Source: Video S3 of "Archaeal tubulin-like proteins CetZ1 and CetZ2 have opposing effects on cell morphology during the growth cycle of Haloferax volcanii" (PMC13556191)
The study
The authors ask what CetZ2 does in this shape-changing archaeon, using deletion, overproduction, GTPase mutants and fluorescent tags at different stages of batch culture.

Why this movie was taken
It shows computer tracking of tagged CetZ2 in living cells. Wild-type cells overproduce CetZ2 fused to mTurquoise2 (CetZ2-mTq2) from a plasmid; the label reads "WT + CetZ2-mTq2, 96 h", which the paper calls mid-stationary phase. Grey/white is CetZ2-mTq2 fluorescence. There are six fields (three rows, two columns), each shown twice: fluorescence alone on the left, and the same field on the right, where yellow TrackMate2 tracks are overlaid. Tracking covers XY motion only, not Z. Cells were on an agarose pad on a 37°C stage. There are 31 frames, 1 min apart, and the clock runs from 00:00 to 00:30 (30 min, so read as h:min). The scale bar length for this movie is not given in the text available.

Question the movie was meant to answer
Does the CetZ2-mTq2 signal change position within cells over 30 min, and if so, along what paths?

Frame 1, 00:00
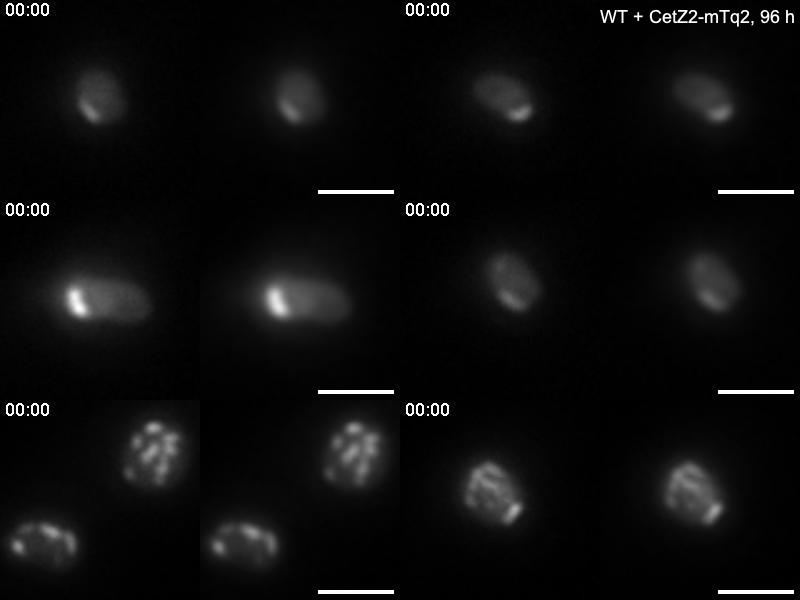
Haloferax volcanii is an archaeon that switches between plate-like and rod-shaped cells, and CetZ2 is one of its tubulin-superfamily proteins. Known relatives bind GTP between subunits, assemble head to tail into protofilaments and lose them after hydrolysis, so they can reorganise without a motor. In this species CetZ1 is known to promote rod formation and motility, while CetZ2's role is less clear. Here wild-type cells, which keep their own CetZ proteins, overproduce CetZ2-mTq2 in mid-stationary phase, and the test is whether its assemblies relocate over 30 minutes.

At the start CetZ2 is already partitioned between a dispersed pool, seen as faint fluorescence filling the cells, and concentrated assemblies. Four cells, three ovoid and one elongated, each hold one dominant patch at an end or along the edge; in the elongated cell it forms a bright band across one pole. The cells in the bottom row instead carry many foci and short streaks, and one combines these with a bar at its edge. The peripheral placement suggests association with the envelope, probably as polymers, though clusters or overproduction-driven aggregates could look similar. The two patterns may be different stages of assembly or simply cell-to-cell variation; one frame cannot reveal movement, and no tracks have been drawn yet.

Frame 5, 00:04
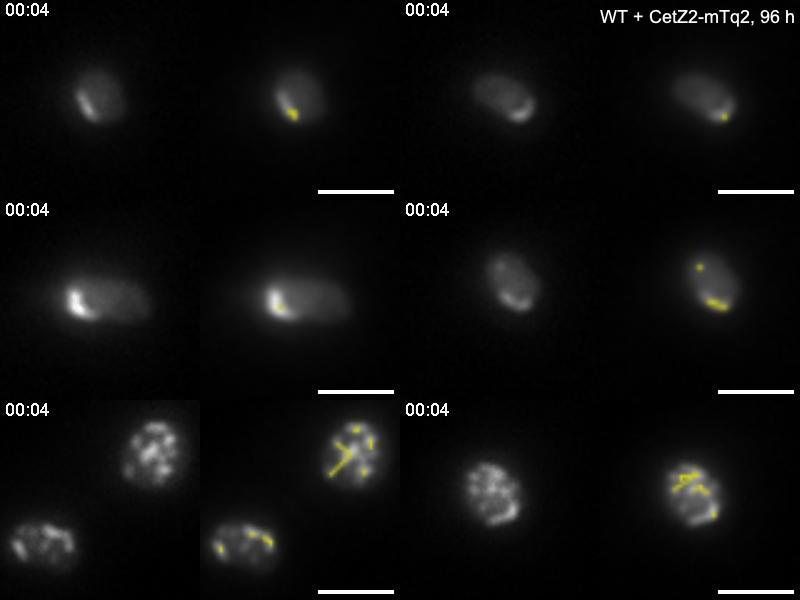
CetZ2 assemblies are rearranging within minutes while the cells keep their outlines and orientation, so whole-cell rotation or drift is an unlikely explanation. In the single-patch cells the assembly stays at its end of the cell but remodels along the edge: the upper-left patch lengthens up one side, its neighbour's polar patch becomes a curved arc, and the elongated cell's band bends around a corner of the pole. This supports envelope association. Polymer growth and loss at different ends, or sliding along the membrane, could each do it.

The multi-focus cells change faster. In the lower-right cell, interior streaks give way to foci from one minute to the next, and the edge bar compacts, then extends along the adjoining margin by 00:04. Tracks are short in the single-patch cells and longer here, but the long straight one arises in a single minute and may link separate foci, or foci shifting in Z, rather than follow one travelling assembly.

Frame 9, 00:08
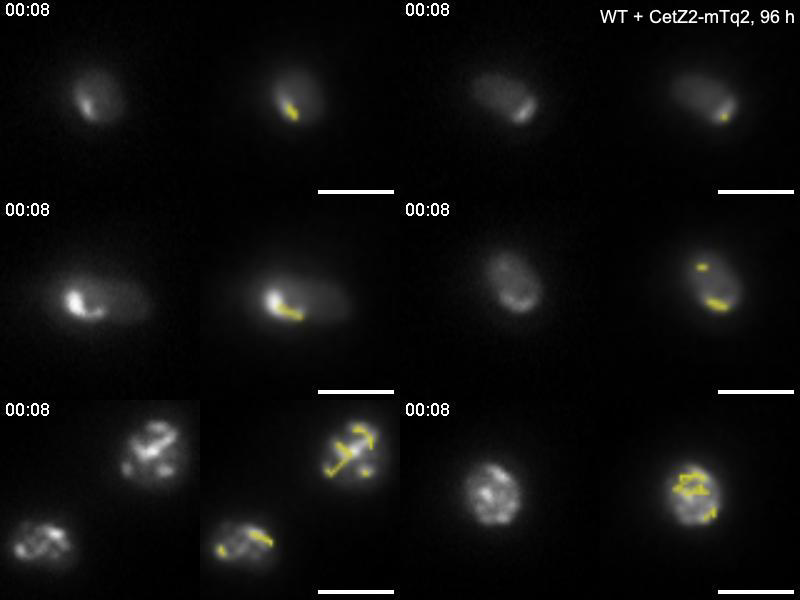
CetZ2 is now redistributing along cell edges, and the elongated cell shows it best. Its polar band sends a thin arm around the corner and along one side, lengthening steadily to 00:08, while the bright patch stays at the pole. This looks more like extension, by subunit addition or by sliding of filaments out of the patch, than transport of the whole assembly. The track reaches along the arm only at 00:08, so it follows a spot the software detected late. In the upper-right ovoid cell, the arc straightens into a bar across the same pole. The upper-left patch stays bright on its edge, and in the ovoid cell beside the elongated one the polar arc now has two peaks, so CetZ2 spreads around that pole without clear loss.

In the lower-right cell the edge bar breaks into foci, while a streak strengthens at the opposite margin, consistent with local disassembly and reassembly from a shared pool. That cell's outline also grows rounder, though losing a bright bar from its end could itself alter the apparent outline. In the cell at the upper right of the neighbouring field, foci give way to joined oblique bars. These may lie on the membrane facing the camera rather than inside the cell.

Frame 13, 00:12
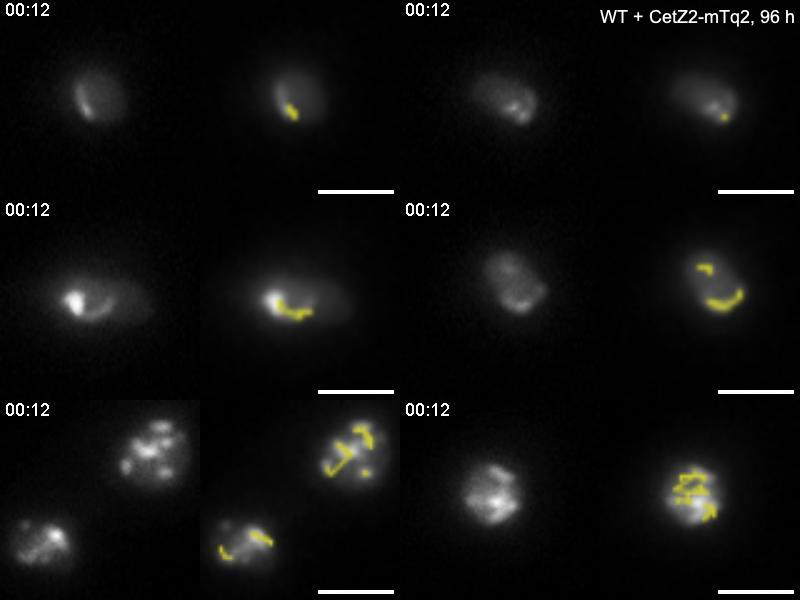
CetZ2 is both extending and breaking up its assemblies, in different cells at the same time. In the elongated cell the arm keeps lengthening and its tip curls back across the cell while the polar patch stays put. This favours growth or sliding out of an anchored patch, although the curled part could lie on the membrane facing the camera or leave the envelope.

In the ovoid cell beside it, the faint polar arc spreads around the corner onto the adjoining side. The track jumps there at 00:11, probably following a shifted intensity peak rather than a travelling particle. The upper-left patch thins into a longer line along its edge, with a weaker peak at its far end by 00:12, a spread that its nearly static track misses.

The upper-right bar instead splits into foci by 00:11, and the oblique bars in the multi-focus cell also separate into foci. In the lower-right cell, which has become nearly round, scattered foci give way to a brighter cluster near one edge, consistent with fusion, recruitment from the shared pool, or overlap in Z.

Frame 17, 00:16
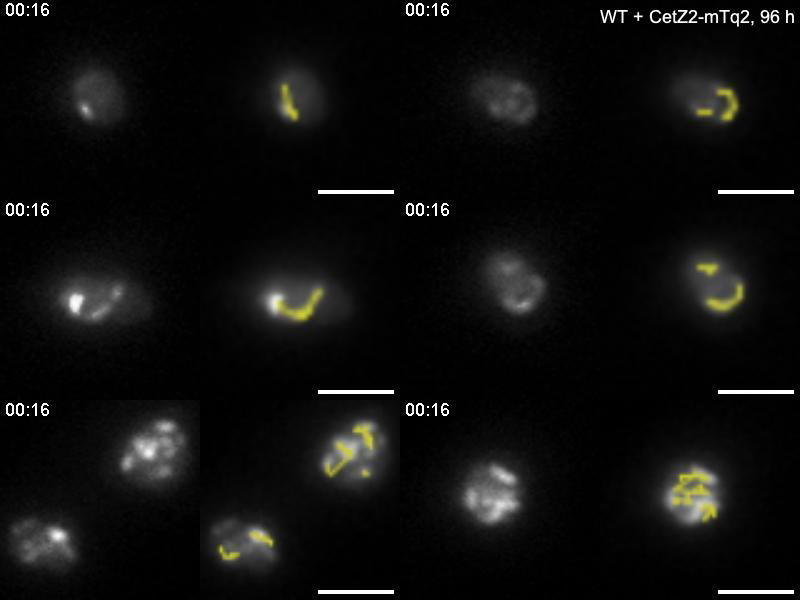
CetZ2 is leaving its starting patches along the cell edges, and in three cells it now draws loops or hooks. In the elongated cell the arm crosses toward the opposite side and turns beaded from 00:14; by 00:16 its tip carries a bright focus, and a dim gap separates it from the compacting polar patch. The arm therefore seems able to persist with little connection to the patch. Subunits are probably lost near the base while the tip persists or grows, though sliding, or a base out of focus, would look similar.

In the upper-right cell the polar patch has gone; CetZ2 runs as a faint curved outline, and a focus on each flank moves away from the pole to about midcell by 00:16. In the other ovoid cell the arc extends into a nearly closed loop.

The upper-left line divides at 00:13 to 00:14. One bright focus stays put, while the far part separates and moves on along the edge as it fades. Its track jumps up the line then, so it links two assemblies. Filaments sliding on the envelope, or treadmilling, as known for the related protein FtsZ (PMC11473364), could carry such a piece away.

The multi-focus cells change less, although the lower-right edge bar sharpens as the central cluster disperses.

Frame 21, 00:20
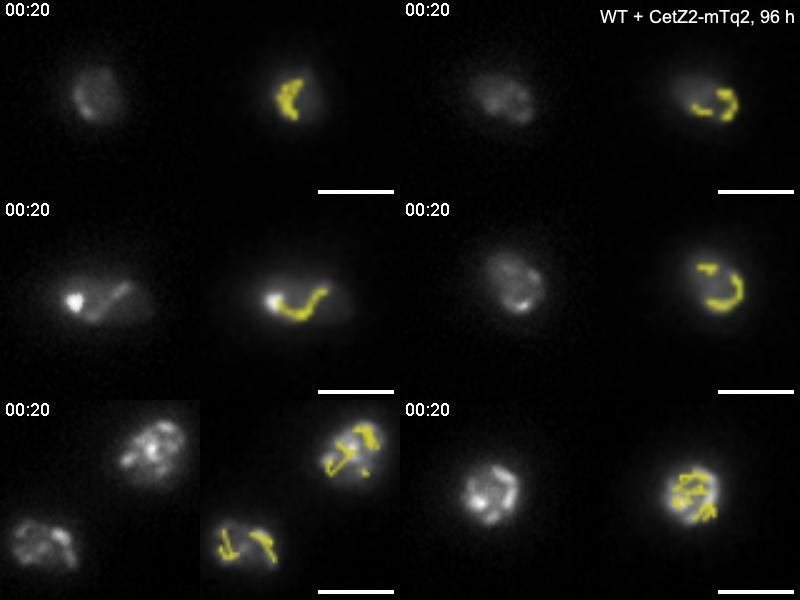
CetZ2 is moving toward the cell margin in the lower-right cell, where interior streaks fade and bars build up around the edge. The upper edge bar lengthens down the side from 00:18, and by 00:20 it forms part of a broken ring around a dimmer centre. Subunits released from interior streaks may be reassembling on the envelope, although streaks on the membrane facing the camera could instead have slid outward.

In the elongated cell the patch remains a compact focus, while the arm becomes a smoother diagonal line. Its tip advances about half as far as in the previous four minutes, bending by 00:20, so extension has slowed. The arm's survival despite its weak link to the patch supports a separately stable assembly.

In the upper-left cell the stationary focus sends a second line up the edge from 00:18, while the faint piece released earlier continues around the far end of the cell. CetZ2 thus leaves this site repeatedly and in the same direction, which fits sliding or treadmilling along the envelope better than random reassembly. The zigzag track probably hops between peaks on this line. The other ovoid cell's loop breaks into foci, with the brightest at its pole, and the upper-right outline becomes patchy.

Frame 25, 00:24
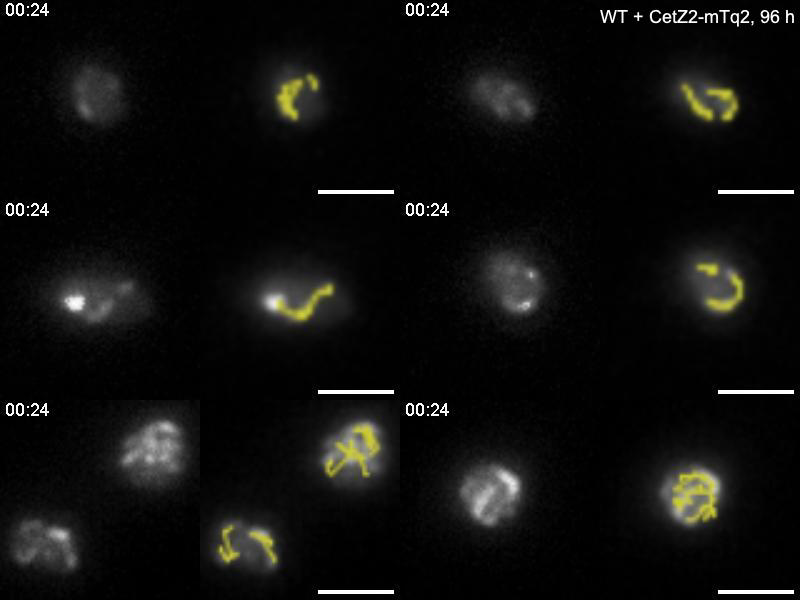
CetZ2's marginal arrangement in the lower-right cell proves temporary. The edge bar first becomes more continuous, then a hooked streak forms inside the outline at 00:22 and lengthens into an oblique bar across the cell by 00:24, while much of the lower ring is lost. Disassembly and reassembly from a shared pool could explain this, as could filaments sliding onto the membrane facing the camera; either way, the earlier shift to the edge was not a one-way step.

In the elongated cell the arm's middle dims, leaving a curved segment near the still-bright patch and a separate tip that creeps slightly forward. Subunit loss can probably occur along the arm, not only near its base, though defocus could hide a thin link.

In the upper-left cell the travelling piece rounds the far end and approaches the side opposite its source, where a new track picks it up at 00:22; the second line follows behind it. In the upper-right cell a faint focus passes midcell along one flank into the opposite half, and the track advances stepwise with it. In both cells CetZ2 therefore moves away from its starting patch along the edge. The ovoid cell beside the elongated one keeps two sharp foci, on its side and pole.

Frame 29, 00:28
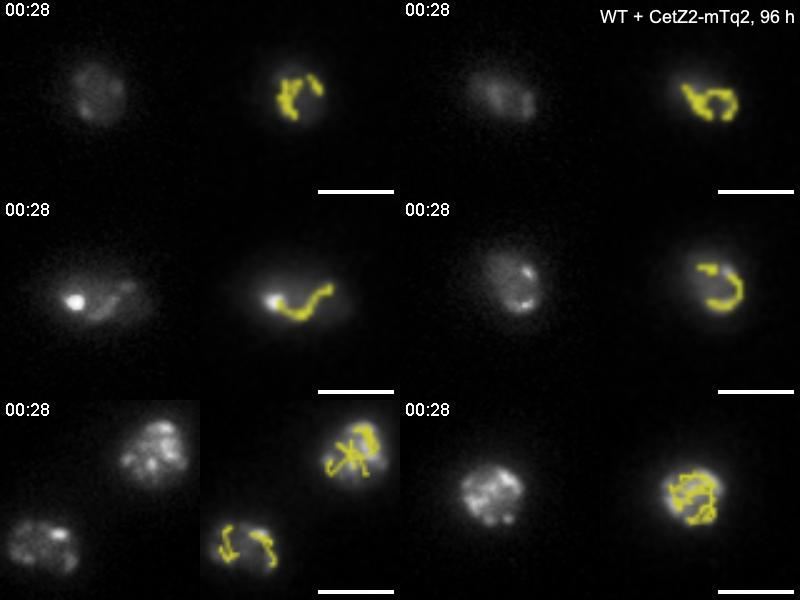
CetZ2 completes a trip around the edge in the upper-left cell, where the travelling focus brightens at 00:26 on the side opposite the stationary one. It has covered roughly 140° of the outline since about 00:14, near 10° per minute, while the second piece trails it. In the upper-right cell, peaks now form near midcell and at the original pole, so CetZ2 has reappeared where its patch was lost.

In the lower-right cell the oblique bar holds until about 00:25 and fragments by 00:27, leaving scattered foci, some at the margin, but the upper edge bar persists. In the neighbouring field, the upper cell's focus below its centre brightens to 00:27, and the lower cell's arch breaks up but keeps its brightest edge spot. Filaments probably fragment or lose subunits, some of which may be recaptured by surviving foci; tilting out of focus could contribute.

In the elongated cell the polar focus stays fixed while the gap in the arm shifts outward: the inner segment advances into it as the distal segment shortens from behind, its tip nearly stationary. Growth at one end with loss at the other would do this, though sliding could contribute.

In the ovoid cell beside it, the side focus stretches into a short bar that has crept slightly farther from the polar spot.

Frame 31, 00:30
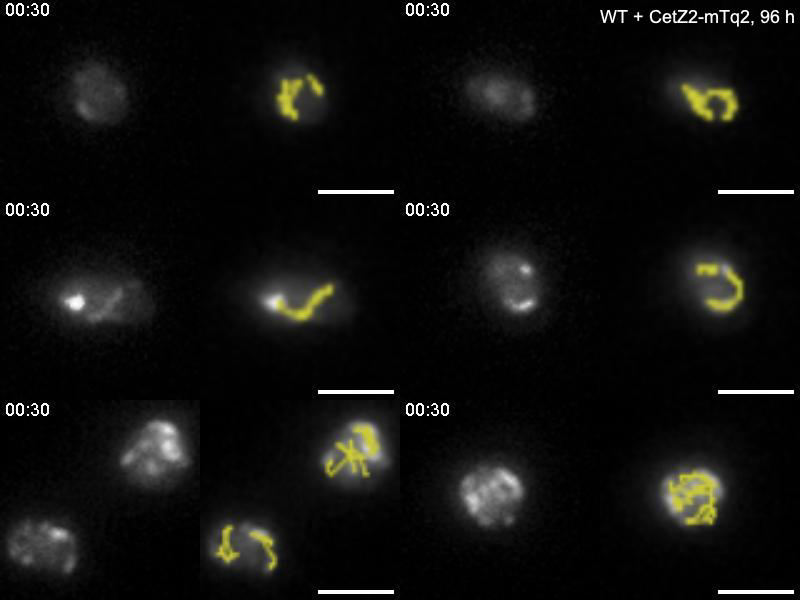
CetZ2 is still remodelling as the movie ends. In the upper cell of the two-cell field, foci merge into bars along both flanks by 00:30, and the focus below its centre fades, so that site was not durable. Its neighbour's bright edge spot weakens. In the lower-right cell, a focus brightens on one side at 00:29, the two at the lower margin fade, and the upper bar remains. Foci and bars are therefore probably interchangeable states rather than successive stages, though focus changes could contribute.

In the ovoid cell with two assemblies, the side bar shrinks back to a focus and moves a little farther along the edge. The elongated cell keeps its polar focus, while the gap in the arm moves outward again, leaving little of the distal segment. The upper-left cell's travelling focus dims on the far side, while the original focus holds its place.

Over 30 minutes CetZ2 does relocate, and in the single-patch cells it often does so steadily along the cell edge, away from the starting patch. Most cells keep their shape; the lower-right one looks rounder than at the start. Directed movement, extension and reassembly fit dynamic polymers better than inert aggregates, but this movie cannot separate subunit turnover from sliding.

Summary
CetZ2 belongs to the tubulin superfamily, whose known members assemble into GTP-dependent polymers. Here CetZ2-mTq2 is divided between a dispersed pool and bright assemblies, mostly at cell edges, that rearrange within minutes.

At 00:00 four cells hold one dominant patch and three hold many foci or streaks. In the elongated cell, CetZ2 sends an arm out of the polar band in the first minutes; it curls across the cell by 00:16 and slows by 00:20, while the band contracts to a polar focus. A gap opens in the arm about 00:21 and moves outward to 00:30. In the upper-left cell one focus stays put while a line extends from it twice; the first piece separates about 00:14 and travels around the edge to the opposite side by 00:28. The upper-right patch breaks up from 00:11, and a focus passes midcell by 00:24. In the ovoid cell beside the elongated one, a polar arc becomes a near-loop by 00:16, then two assemblies. In the multi-focus cells CetZ2 alternates between foci and bars.

These movements suggest dynamic polymers, probably bound to the envelope, that treadmill, slide, or both.

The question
Yes, CetZ2-mTq2 changes position within cells, and the movie shows this clearly. The elongated cell's arm is absent at 00:00, short at 00:08 and across the cell at 00:16, while the pole stays occupied. The upper-left cell shows a travelling focus, which covers roughly 140° of the outline in 14 minutes.

In single-patch cells the paths mostly follow the edge, away from the starting patch. In multi-focus cells, the crossing and star-shaped tracks (00:24, 00:30) probably link different foci, so their paths remain unclear. Tracking is in XY only, and display brightness appears rescaled while noise grows, so brightness is a poor measure of subunit gain or loss. Tracks cannot distinguish sliding from treadmilling or a shifting intensity peak.

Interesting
1. CetZ2 persists at one site while material leaves it, at the elongated cell's pole and at the upper-left cell's edge. Such sites may anchor or nucleate polymers, or hold a stable aggregate. Confidence is moderate, from two cells. Photobleaching recovery (FRAP) at the site and along the departing line would show whether subunits stay still, as in treadmilling, or move with it.

2. The movement appears to need GTPase activity and CetZ1. In the paper's companion movies, wild-type CetZ2 patterns lose most of their resemblance to themselves within 20 minutes (median correlation 0.15 in one movie and 0.45 in another), while the GTPase mutant E212A (about 0.9) and CetZ2 in *cetZ1*-deletion cells (0.88) largely hold theirs. Confidence is moderate: cells per group are few (6 to 21), with only 6 for the deletion, and whether CetZ1 acts directly is unknown. Restoring CetZ1 by titration in the deletion strain, with CetZ2 levels matched, would test this.

3. The lower-right cell grows rounder over the first 12 minutes, its length-to-width ratio falling from about 1.3 to 1.05, as its edge bar breaks up, and it stays so. CetZ2 might locally shape the envelope, but the bar itself may distort the apparent outline. Confidence is low. An independent membrane label with three-dimensional imaging would show whether curvature follows CetZ2.

